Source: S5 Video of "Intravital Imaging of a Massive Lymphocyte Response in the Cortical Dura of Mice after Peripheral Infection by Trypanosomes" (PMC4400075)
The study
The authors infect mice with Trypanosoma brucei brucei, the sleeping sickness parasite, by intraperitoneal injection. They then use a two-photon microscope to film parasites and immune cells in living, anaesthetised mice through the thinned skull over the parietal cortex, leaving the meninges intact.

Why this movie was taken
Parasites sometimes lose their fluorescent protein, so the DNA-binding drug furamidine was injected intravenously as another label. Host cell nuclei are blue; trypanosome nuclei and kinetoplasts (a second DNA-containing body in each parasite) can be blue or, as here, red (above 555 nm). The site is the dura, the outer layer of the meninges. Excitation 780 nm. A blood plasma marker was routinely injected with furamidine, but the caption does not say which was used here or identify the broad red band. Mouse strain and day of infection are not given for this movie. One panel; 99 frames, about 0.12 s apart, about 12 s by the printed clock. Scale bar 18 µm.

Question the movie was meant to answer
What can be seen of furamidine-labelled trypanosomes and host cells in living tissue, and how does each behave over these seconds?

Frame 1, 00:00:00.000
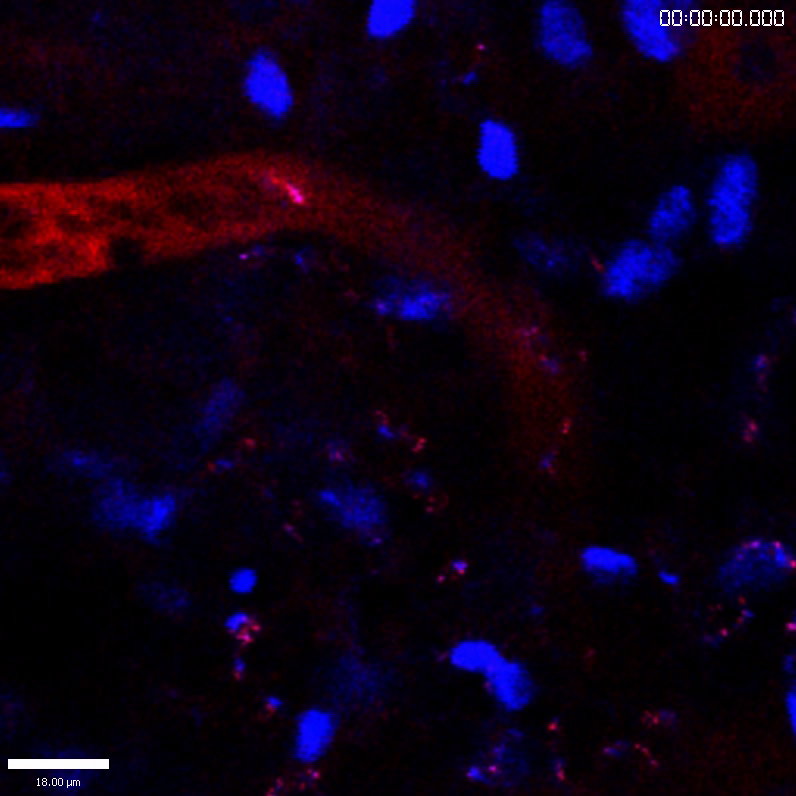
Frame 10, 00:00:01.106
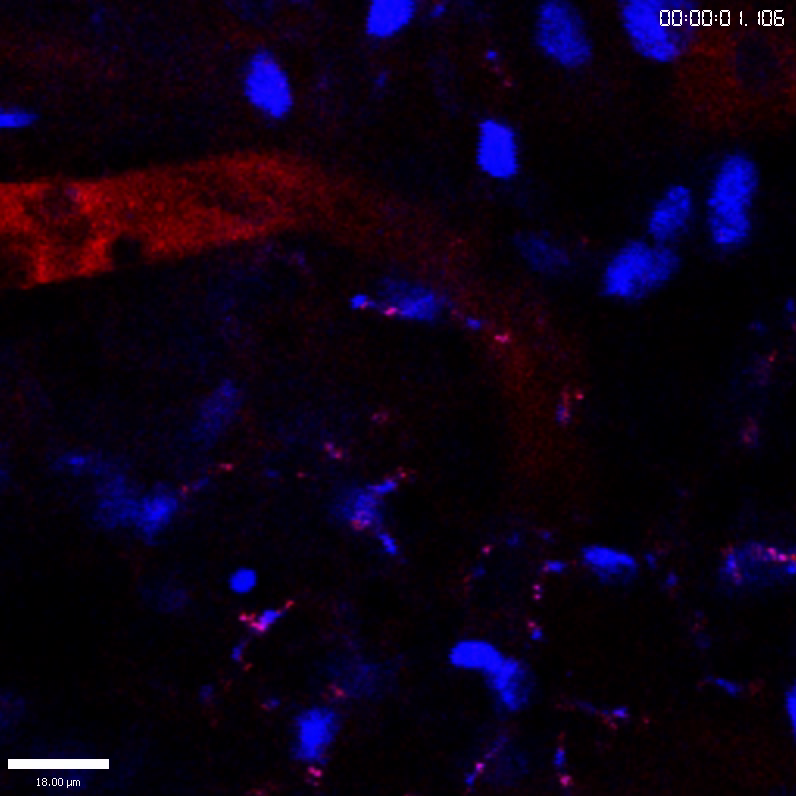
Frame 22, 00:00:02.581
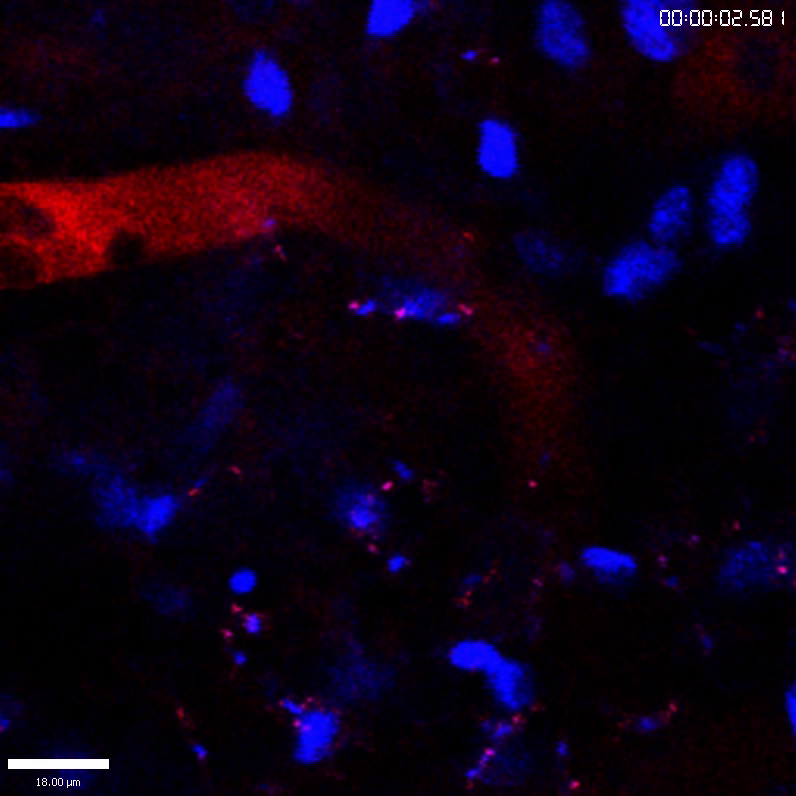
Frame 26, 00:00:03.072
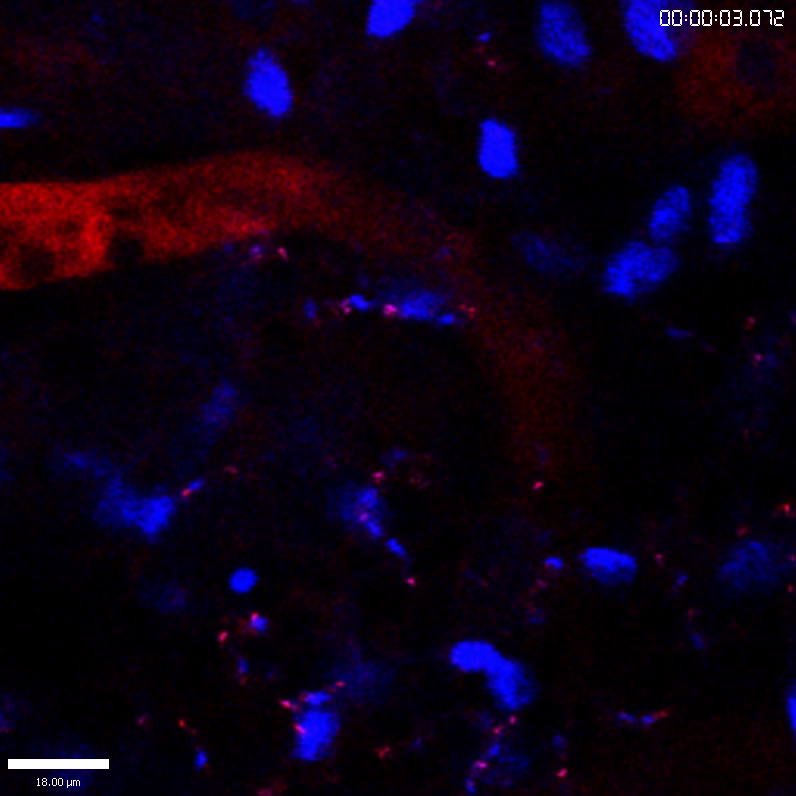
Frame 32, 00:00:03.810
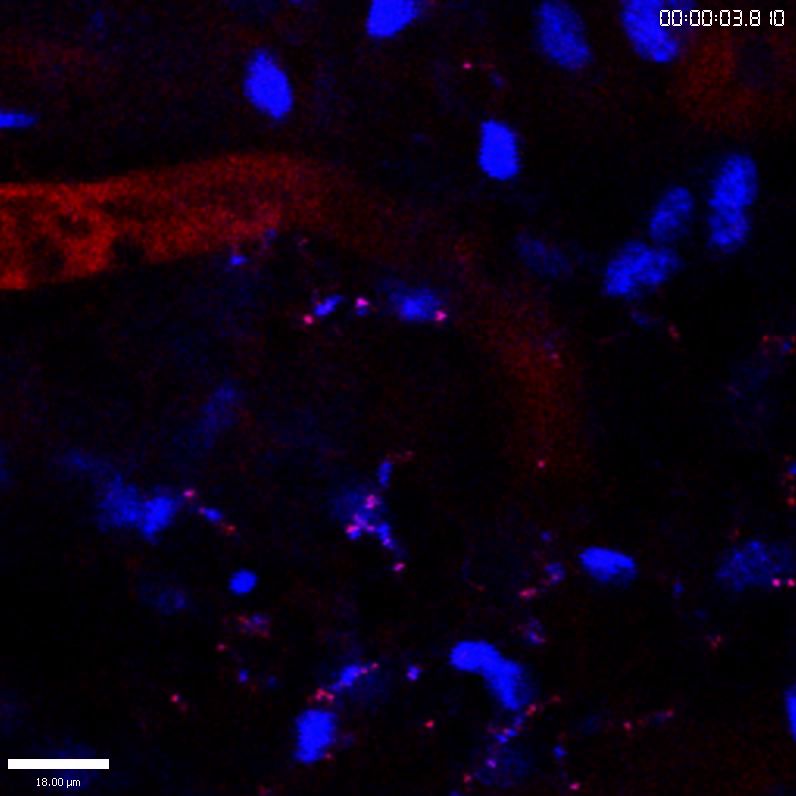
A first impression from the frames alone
An internal polarity mark suggests one turn, followed by several reversals without turning. Frames show: the short-wavelength body lies closer to the punctum nearest the irregular host nucleus early on (frames 12 and 26), but closer to the punctum facing away from it late (frames 83, 87, 90). The only large rotation seen is the pivot of about 110° up to frame 32. After it the parasite goes to the small round nucleus, returns, goes again and returns without its order flipping. Established: trypanosomes can swim backwards in narrow pillar arrays and collagen networks (PMC3499580). Inference: after one turn the cell probably shuttled by reversing its beat or by elastic recoil, and both ends of the same parasite met the same host cell, so contact would not be specific to one end. The asymmetry of the bodies could serve as a heading marker in parasites whose flagella are unlabelled.

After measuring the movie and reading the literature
One parasite shuttles in dura without turning
In one tracked sleeping-sickness parasite, an uneven dye pattern shows two out-and-back trips in about 3.4 seconds with either end leading, but it swung round again afterwards, so the claim of a single turn does not hold.

What could not be tested comes first: no flagellum is labelled, there is one optical plane at 8 frames/s, linking was by hand, and only one parasite could be followed.

That trypanosome carries a blue body and two red puncta. The near punctum (R1) was closer to the blue body than R2 in 62 of 65 scorable frames across three stretches (medians about 2.5 and 6.4 µm). The pattern is not perfect: the order inverts in 3 of 28 frames at the far turn point, and in frames 77-81 blue lies nearer R2 in 5 of 5 frames, where it overlaps the host nucleus. Tissue drift is zero and no frames repeat.

The central claim holds for frames 33-61. R2 moved from -0.7 to +9.6 µm along the line between the two host nuclei, back to +1.7, out to +5.1 and back to -1.0, while heading stayed between about -23° and -77°. So in two of two trips within about 3.4 s, R1 led outward and R2 led on return. R1 is merged with the blue body or missing in some of these frames, so the case rests mainly on R2 staying on one side.

The 'only one turn' part fails. After the hinge-like turn at frames 27-32, the heading swings back about 65° at frames 61-65 and stays there to frame 70, with the order relative to the irregular nucleus changed. A further turn of about 170° by frame 78 is only inferred: the puncta merge at frame 76, extra spots appear, and swapped labels would remove it. The late order therefore cannot be tied firmly to the earlier runs. The colour cue agrees in three stretches but not significantly in 33-61.

The likeliest cause is beat reversal in a confined space, known for T. brucei in pillars and collagen, blood films and tsetse tissue, and for a fish trypanosome in living zebrafish. It is inferred. Elastic recoil remains possible, as the cell shortens at the turn point. Anterior and posterior cannot be assigned: the paper reports at most two labelled DNA bodies per parasite, and related diamidines stain other organelles. Contact of both ends with one host cell fits the projected positions but is unproven.

The source paper shows labelled parasites (Fig 3) and confined whole-parasite tracks (Figs 10, 11), but in the passages read does not consider which end leads. S4 and S6 cannot test it. What remains new is a single in vivo example of a known kind of motility.

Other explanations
1. Elastic recoil of a compressed or tethered cell: ~0.2. For: shortening at f40-46, return to the same place. Against: R2 itself travels ~10 µm; a second excursion follows.
2. A turn hidden out of plane at f40-46: ~0.1. For: R1 is missing at f46 and the span shortens. Against: R2 stays on the same side of the blue body.
3. Takeover by another parasite: ~0.05 for f1-61; ~0.25 for f71-78, where puncta merge and extra spots appear. The shuttling in f33-61 does not depend on the later stretch.
4. Bodies are mobile vesicles, so no fixed heading marker: ~0.15. For: three or more spots, against nucleus plus kinetoplast; order against the label in f77-81 (5/5). Against: spacing is similar in three stretches.
5. Tissue motion: <0.02; drift is zero.
6. Both ends of one parasite contacting the host cell: compatible with positions, untested, since nuclear label in projection does not show membrane; the late R2 contact also depends on identity through the fold.
(3 and 4 concern identity and marker, and overlap with the others.)

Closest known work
Nearest: PMC3499580 (opened), T. brucei in narrow pillars and collagen; about half of persistent swimmers go backward by beat reversal. Same: reversal under confinement, same species. Differs: in vitro, flagellum resolved.
PMC6759355 (opened): T. carassii in live zebrafish; forward and backward swimming in fins, whip-like turns; calls itself the first report of backward swimming in a vertebrate host. Differs: fish parasite, published later than this movie.
PMC5570225 (opened): T. brucei reverses in tsetse tissue. Differs: insect host.
PMC4752354 (opened): T. brucei and relatives in blood films; beat reversal and backward swimming. Differs: not tissue.
PMC3957857 (opened): related diamidines stain several organelles.
PMC5595162 and PMC10651106 (opened): mouse dura protocol and lymph nodes; no reversal in passages read.
PMC1479144 and PMC1932548 (DB75 distribution): not available.
Left as new: one cell in mouse dura seen to move with either end leading, read from dye spots.

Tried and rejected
Automatic tracking failed: blue hopped onto R2, R1 onto the blue body at f42-45, R2 onto an extra spot at f63-68; its summary numbers are not used. Its backward track for f77-99 is used, and f77-81 runs against the label. The colour ratio failed as a marker in f33-61 (p=0.26). Field-wide triplet count has no chance level. A second parasite was too crowded to track. S6 centroid tracking jumped between parasites and is not used. Repeated frames and drift were excluded. My earlier figures of a ~90° swing at f61-66 and of 'two further' turns as shown are narrowed: ~65° is seen, and the later turn is inferred.

